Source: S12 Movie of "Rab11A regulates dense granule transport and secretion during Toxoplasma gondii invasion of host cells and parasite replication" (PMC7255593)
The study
The authors ask what Rab11A does in vesicle traffic and secretion in this parasite, during replication inside host cells (human foreskin fibroblasts) and during motility and invasion. They use parasites in which Rab11A-WT or an inactive, GDP-locked Rab11A (Rab11A-DN), both mCherry-tagged, is stabilised by the drug Shield-1.

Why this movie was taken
It is a washout experiment. Intracellular Rab11A-DN parasites were pre-induced with 0.5 µM Shield-1, then Shield-1 was removed to stop Rab11A-DN expression, and they were filmed live 4 h later by spinning-disk confocal with a super-resolution module. They also express SAG1ΔGPI-GFP, a soluble cargo carried in dense granules (secretory vesicles) and found in the vacuolar space once secreted. The file is one greyscale panel, presumably the GFP channel; mCherry is not shown separately. The printed clock runs from 0 to 40 s over 41 frames, so about 1 s per frame; the caption's 4 fps may be playback speed. No scale bar is visible.

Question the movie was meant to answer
After Shield-1 removal, where are the dense granules, how do they move, and where is the GFP cargo?

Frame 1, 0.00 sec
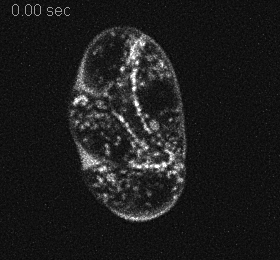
An intracellular *Toxoplasma* colony sits inside its parasitophorous vacuole, the membrane-bound compartment in which parasites divide within the fibroblast. Probably four or so tightly packed parasites are in this optical section. Each normally packages soluble SAG1ΔGPI-GFP into dense granules, carries them through its cytoplasm (in other work, on actin with myosin F) and fuses them with its plasma membrane, emptying cargo into the vacuolar space. Rab11A is the GTPase under test; its GDP-locked form should interfere with whichever step needs active Rab11A. Four hours after Shield-1 removal, the remaining Rab11A-DN should be falling, though mCherry is not shown to confirm it.

At this moment the cargo occupies both ends of the pathway. GFP fills the vacuolar space as a smooth rim around the colony and as wedges where rounded parasites part from the vacuole membrane, so some has been secreted, whether since washout or before induction. Many puncta, probably dense granules, remain in the cytoplasm, around dark areas that are likely nuclei or other organelles excluding the cargo. Beaded lines follow the boundaries between parasites; they could be granules lined up at the cortex or cargo in narrow intercellular clefts. Movement should help separate these.

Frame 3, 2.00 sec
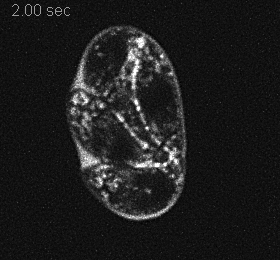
The cargo pool inside the parasites rearranges within two seconds, while the secreted pool stays put. GFP in the vacuolar rim and wedges keeps its shape and roughly its brightness. In the cytoplasm, scattered puncta thin out, mostly by 1 s in the middle of the bottom parasite and mostly between 1 and 2 s in the middle of the left-hand one. The round body beside the long beaded line blurs. As the bottom parasite's dark middle clears, one bright punctum, probably a granule, stands out there at 1 s and is still present at 2 s.

Because the two parasites lose puncta in different seconds, a single shift of the whole focal plane does not fully explain the change; granules moving out of plane probably contribute, though tilt could too. Nothing here shows a burst of secretion or a directed run.

The beaded lines persist as the cytoplasmic pattern changes, supporting their placement at parasite boundaries. The long one can now be followed farther toward the crowded junction, and a pair of bright beads midway along it holds nearly still between one and two seconds. That fits either docked granules or cargo trapped in a cleft.

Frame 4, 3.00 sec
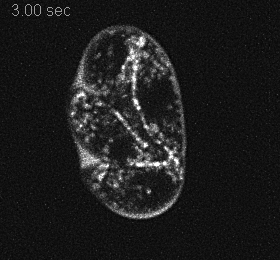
The granules inside the parasites keep reshuffling from second to second, while cargo along the parasite boundaries stays almost fixed. In the left-hand parasite, the ring-like cluster against the vacuole membrane opens into an arc and separate puncta, and puncta return to the cytoplasm that had looked empty. The round body beside the long beaded line, blurred at 2 s, is sharp again in the same place. The return of both within a second argues that the earlier thinning was partly granules leaving the focal plane, or the plane shifting, rather than secretion. Cluster remodelling is harder to explain by focus alone, so some granules are probably mobile, but one-second sampling is too coarse to match individuals or tell diffusion from motor-driven runs.

Other cargo holds still. The bead pair on the long line has kept its place for two seconds, the line above the bottom parasite resolves into beads, and the lone punctum deep in the bottom parasite has stayed near one spot since 1 s. Beads at a boundary fit tethered granules at the cortex, though cargo pooled unevenly in a cleft remains possible; the deep punctum shows that a brief pause needs no boundary. The secreted pool in the rim and wedges does not visibly change.

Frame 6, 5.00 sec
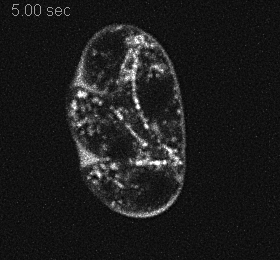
Granules at the parasite boundaries now show some mobility of their own. The shorter diagonal line was nearly continuous at 3 s; by 4 s a bright cluster stands out at its upper end, and by 5 s a gap separates that cluster from the lower stretch, which keeps its course. Freely diffusing cargo in an open cleft should refill such a gap, so this favours granules held along the cortex, some of which shift or leave, although a local tilt out of focus could also do it. The bead pair on the long line has now stayed put for about four seconds, as tethered granules would.

A thin, smooth GFP film runs from the upper wedge between the two left-side parasites, as it did at the start, and is probably secreted cargo in a cleft. Its evenness contrasts with the beaded lines. In the left-hand parasite, puncta gather into fewer, brighter clumps near the vacuole membrane, but the secreted pool does not visibly grow, so this is redistribution without detectable release.

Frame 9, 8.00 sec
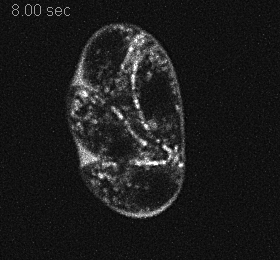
Granules along the parasite boundaries keep changing their spacing while the boundaries themselves hold their course. The gap in the shorter diagonal line closes over about three seconds: a bead stands in it at 6 s, more of the line fills by 7 s, and by 8 s it is almost continuous. Granules may be shifting along a cortical path, but slow refilling of a narrow cleft or a returning focal plane could look the same, so the gap was weaker evidence for tethering than I suggested. The bead pair on the long line still holds its place, now for about seven seconds, which remains the better sign of docking.

In the left-hand parasite, the bright clumps loosen into smaller, dimmer puncta, so the clustering is reversible. The film I read as secreted cargo loses its smooth inner stretch to scattered puncta, making that cleft less certain. The vacuolar rim and wedges stay steady, with no detectable new release.

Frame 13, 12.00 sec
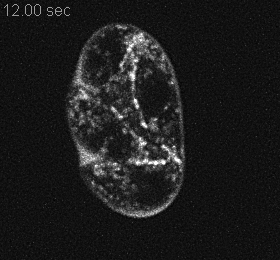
Granules along the parasite boundaries split into groups and regroup within a second, while some positions stay occupied. The shorter diagonal line is almost unbroken from 8 to 11 s, then reopens at 12 s near its earlier gap, leaving a short upper segment and a punctum just off the line. Granules may be leaving the cortex there, though a local focal change remains possible. At the crowded junction, a hook of beads gives way by 11 to 12 s to an oblique row reaching the vacuole edge. I cannot follow single granules through this, so it shows rearrangement rather than a directed run. The bead pair on the long line has held for about 11 seconds, longer than most cytoplasmic puncta keep a recognisable pattern, which suits docking.

The smooth film from the upper wedge reappears at 10 s, so my doubt about that cleft was probably too strong; secreted cargo likely fills it, moving in and out of focus. The secreted pool shows no measurable gain.

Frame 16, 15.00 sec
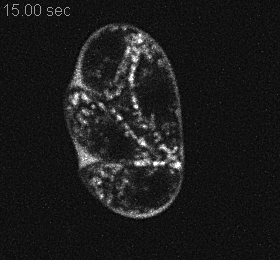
Granules collect along the cortex of the left-hand parasite, where a beaded row now runs from beneath the upper wedge to the crowded junction at 13 and 15 s. At those times the smooth film from the wedge is sharp, and a thin dark band separates it from the bright clumps below. That band probably includes the parasite's membrane and cortex, so the film fits secreted cargo in a cleft and the clumps fit granules still inside.

Around the wedge film, 13 and 15 s look more like each other than like 14 s, so small depth changes contribute there. The left-hand cytoplasm does not alternate in this way: its puncta grow steadily less like the 12 s pattern with each second, as local granule movement would produce. The clumps by the wedge also become discrete, and the row above the bottom parasite divides into two groups by 15 s.

On the long line, a gap opens just above the bead pair at about 13 s, while the pair itself persists. A stretch emptying beside an unmoved pair fits separate, tethered granules better than cargo mixing along an open cleft. The vacuolar pool shows no clear gain.

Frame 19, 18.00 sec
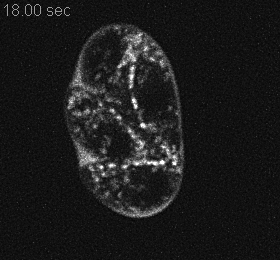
Granules fall into two populations: some hold fixed sites at the parasite edges while others redistribute. The midway pair is not unique. At least seven boundary sites have held a bead at every second since the start: the pair and a bead lower on the long line, two on the diagonal boundary and two in the row above the bottom parasite. The gap above the pair, open since about 13 s, stays open. Freely mixing cargo should have smoothed these patterns, so tethered or very slowly moving granules fit better. In the left-hand cytoplasm, by contrast, the pattern loses about half of its one-second resemblance to itself within roughly five seconds.

Above the bottom parasite, the two groups of beads join by 16 s, and separate beads then extend the row toward the lower wedge at 17 and 18 s. Meanwhile the hooked row in the upper-left parasite breaks up and shortens, and the clumps beneath the upper wedge disperse, then surround a dark space. Gains in one place with losses in another suggest mobile granules, though tilt or depth changes probably contribute, as the wedge film also blurs. The vacuolar rim does not brighten, so no release is detectable.

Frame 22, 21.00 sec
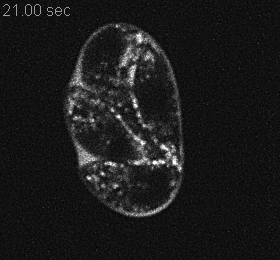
Cargo on the upper stretch of the long line broadens while the fixed bead sites below it stay put. By 20 s that stretch has become a broad, smooth taper, narrowing away from the crowded region above, and it persists at 21 s. It could be soluble cargo in a cleft or granules too crowded to resolve. Either way it ends at the dark gap above the bead pair, which does not fill, so cargo does not appear to spread freely along this boundary. The lower diagonal line also smooths by 21 s, yet two beads at its upper end and the midway pair on the long line still hold their places, which favours tethering there, although trapped pockets of cargo are not excluded.

Inside the left-hand parasite, puncta around the dark space scatter and then form a short row, while a bead leaves the row above the bottom parasite by 19 s. Some granules are probably moving. The film and wedges sharpen together, so a change of depth, rather than new secretion, could explain the clearer clefts.

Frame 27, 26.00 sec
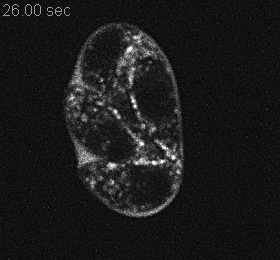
Granules in the left-hand parasite appear to be confined to local areas rather than travelling far. The short row seen mid-cytoplasm at 21 s breaks into scattered arcs at 23 s, and a similar row is back at 24 s before scattering again. A brief change of depth would explain that return better than granules leaving and coming back, though local jostling may add to it.

Along the right-hand parasite's lower edge, the clumps of 21 s give way to a narrow line by 22 to 24 s, which looks beaded again at 26 s. It follows the path of the oblique row seen at 12 s, so this is probably a lasting boundary coming into view.

The broad taper on the long line narrows by 22 s. The gap below it, open since about 13 s, partly fills at 23 s and is dark again from 24 s. That happens in the same second that the cytoplasmic row is missing, so one depth change could explain both. The pair has now held for about 26 s, still consistent with tethering. The wedges and rim show no gain, so no new secretion is detectable.

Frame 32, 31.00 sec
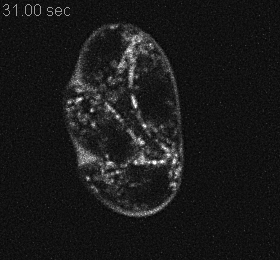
Granules and cargo along the right-hand parasite now trace one almost continuous edge. At 28 to 29 s the long line runs on through a loose cluster into the oblique row, so these are probably parts of one parasite boundary. Its beads still regroup: the cluster is compact at 27 s, strung out at 28 s and dispersed by 31 s, which suggests local granule movement, though depth changes may contribute.

The midway bead pair holds its site at about 31 s but often blurs into a short rod. The gap above it stays open throughout, even as the surrounding pattern changes. Persistent separation favours tethered granules over freely mixing cargo, but a sealed pocket would look similar.

In the left-hand parasite, the clumps and loops near the upper wedge give way to a short bright row at 31 s. Puncta also line the bottom parasite's right edge. These could be granules gathering at the cortex, but the row appears within one second and shows no run. The wedges and rim do not gain GFP, so secretion remains undetected.

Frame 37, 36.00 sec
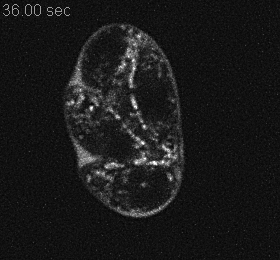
Granules in the bottom parasite change place abruptly at 33 s, when most of the pattern in its granule-rich side is replaced within one second while the left-hand parasite and the long boundary keep theirs. A change confined to one parasite argues against a shift of the whole focal plane; granule movement or a local tilt is more likely. At that moment one punctum appears in its otherwise dark middle, close to where one shone at 1 to 3 s, and it keeps its place through 36 s. If it is a granule, holding still for a few seconds does not require docking at the plasma membrane. The midway bead pair has now held its site about ten times longer, with the gap above it open, so duration rather than stillness alone is what suggests tethering there.

Along the bottom parasite's upper edge, loose clumps near the lower wedge give way by 34 s to a compact segment that lasts to 36 s, while puncta along its right edge thin out. Local granule gathering and a slight tilt are both plausible. In the left-hand parasite, the bright row breaks into clumps within a second and puncta keep regrouping nearby, without a traceable long run.

The wedges and rim gain no clear GFP, so release remains undetected.

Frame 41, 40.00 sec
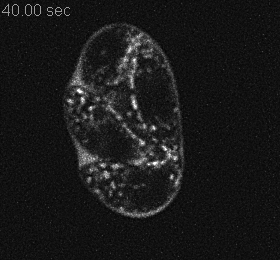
Granules end the movie still rearranging locally. At 37 s the left-hand parasite's pattern is largely replaced within one second, while the upper-left parasite keeps most of its own, so granules there probably moved or that parasite tilted, rather than the whole plane shifting. In the bottom parasite, the compact segment on the upper edge lasts until 39 s, then gives way at 40 s to separate puncta beside the lower wedge, while more puncta resolve in the cytoplasm nearby. Mobile granules probably contribute, but so could a new depth, since clumps beneath the upper wedge in the left-hand parasite also sharpen into discrete puncta at 40 s.

The deep punctum stays compact to 37 s, stretches by 38 s and is a faint broken streak by 40 s, so it was held only briefly. The midway bead pair, often merged into a rod, outlasts it with the gap above still open, as do the other fixed boundary beads, which again favours tethering at the boundary, though not proven docking.

Cargo therefore occupies both granules and vacuolar space 4 h after washout. Over 40 s the rim and wedges dim by about a third, in step with the whole vacuole, as bleaching would produce, so the secreted share does not measurably change. That pool reflects earlier release, and this vacuole alone cannot show whether washout restored secretion.

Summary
*Toxoplasma* packages soluble SAG1ΔGPI-GFP into dense granules, moves them through its cytoplasm and fuses them with its plasma membrane, releasing cargo into the parasitophorous vacuole. Here, 4 h after Shield-1 removal, probably four or so parasites share one vacuole. From 0 s, cargo occupies both ends of that pathway: puncta, probably granules, inside the parasites, and a smooth secreted pool in the vacuolar rim and wedges.

Over 40 s the granules behaved as two populations. At parasite boundaries, at least seven bead sites, including a midway pair, stayed occupied from start to end, though beads between them shifted: a gap in the diagonal line opened by 5 s and had nearly closed by 8 s, and a gap above the pair opened at about 13 s and mostly stayed. In the cytoplasm, puncta regrouped continually, and abrupt local changes struck the bottom parasite at 33 s and the left-hand parasite at 37 s. A deep punctum held still only at 1 to 3 s and 33 to 37 s. Depth changes contributed to some views, as near the wedge film at 13 to 15 s and at 23 s. The secreted pool dimmed by about a third, in step with the whole vacuole, so its share did not grow.

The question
The movie answers partly. Dense granules probably lie in the cytoplasm, clustered near the vacuole-facing edges of the left-hand and bottom parasites, and along parasite boundaries. Boundary sites are nearly fixed, as tethered granules would be; cytoplasmic granules rearrange locally. One-second sampling and crowding prevent reliable tracking, so directed runs are neither shown nor excluded. GFP cargo is in granules and in the vacuolar rim and wedges throughout, so secretion has happened at some time, but no release event appears and bleaching could hide small gains.

The paper's other movies give context. A vacuole expressing Rab11A-DN without washout, and one washed out for 4 h after 1 µM induction, show packed granules with little or no GFP rim. One expressing only the cargo has bright wedges, few granules and smooth clefts. This vacuole looks intermediate, which fits a recovering or never fully blocked secretion. Single vacuoles, different or unstated doses and different display settings mean it does not prove that washout restored secretion.

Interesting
1. At least seven boundary sites hold a bead for all 40 s. Confidence is high that the sites are stable and low that they are docked, since a trapped pocket of cargo could look alike. In other work, dense granules are thought to dock and fuse at apical annuli, small openings in the inner membrane complex (PMC10857790), so beads strung along a whole flank may be tethered without being at release sites. Faster 3D imaging with plasma-membrane and annuli markers, plus bleaching the beads, would test this.

2. Beads line contacts between parasites, whereas the outer rim is mostly smooth. Similar puncta line contacts in the Rab11A-DN vacuoles that show little or no secreted rim, which favours granules over cargo pooled in clefts. I am confident of the contrast, moderately of that reading; bright rim cargo could hide granules at the outer edge. Electron microscopy or a pH-sensitive cargo reporting fusion could settle it.

3. Granules crowd one side of the left-hand and bottom parasites, and dark regions stay largely empty. This could reflect parasite polarity, or simply space left by the nucleus and other organelles. Confidence is moderate for the uneven distribution and low for polarity. Apical, nuclear and actin markers, with actin disruption, would test it.

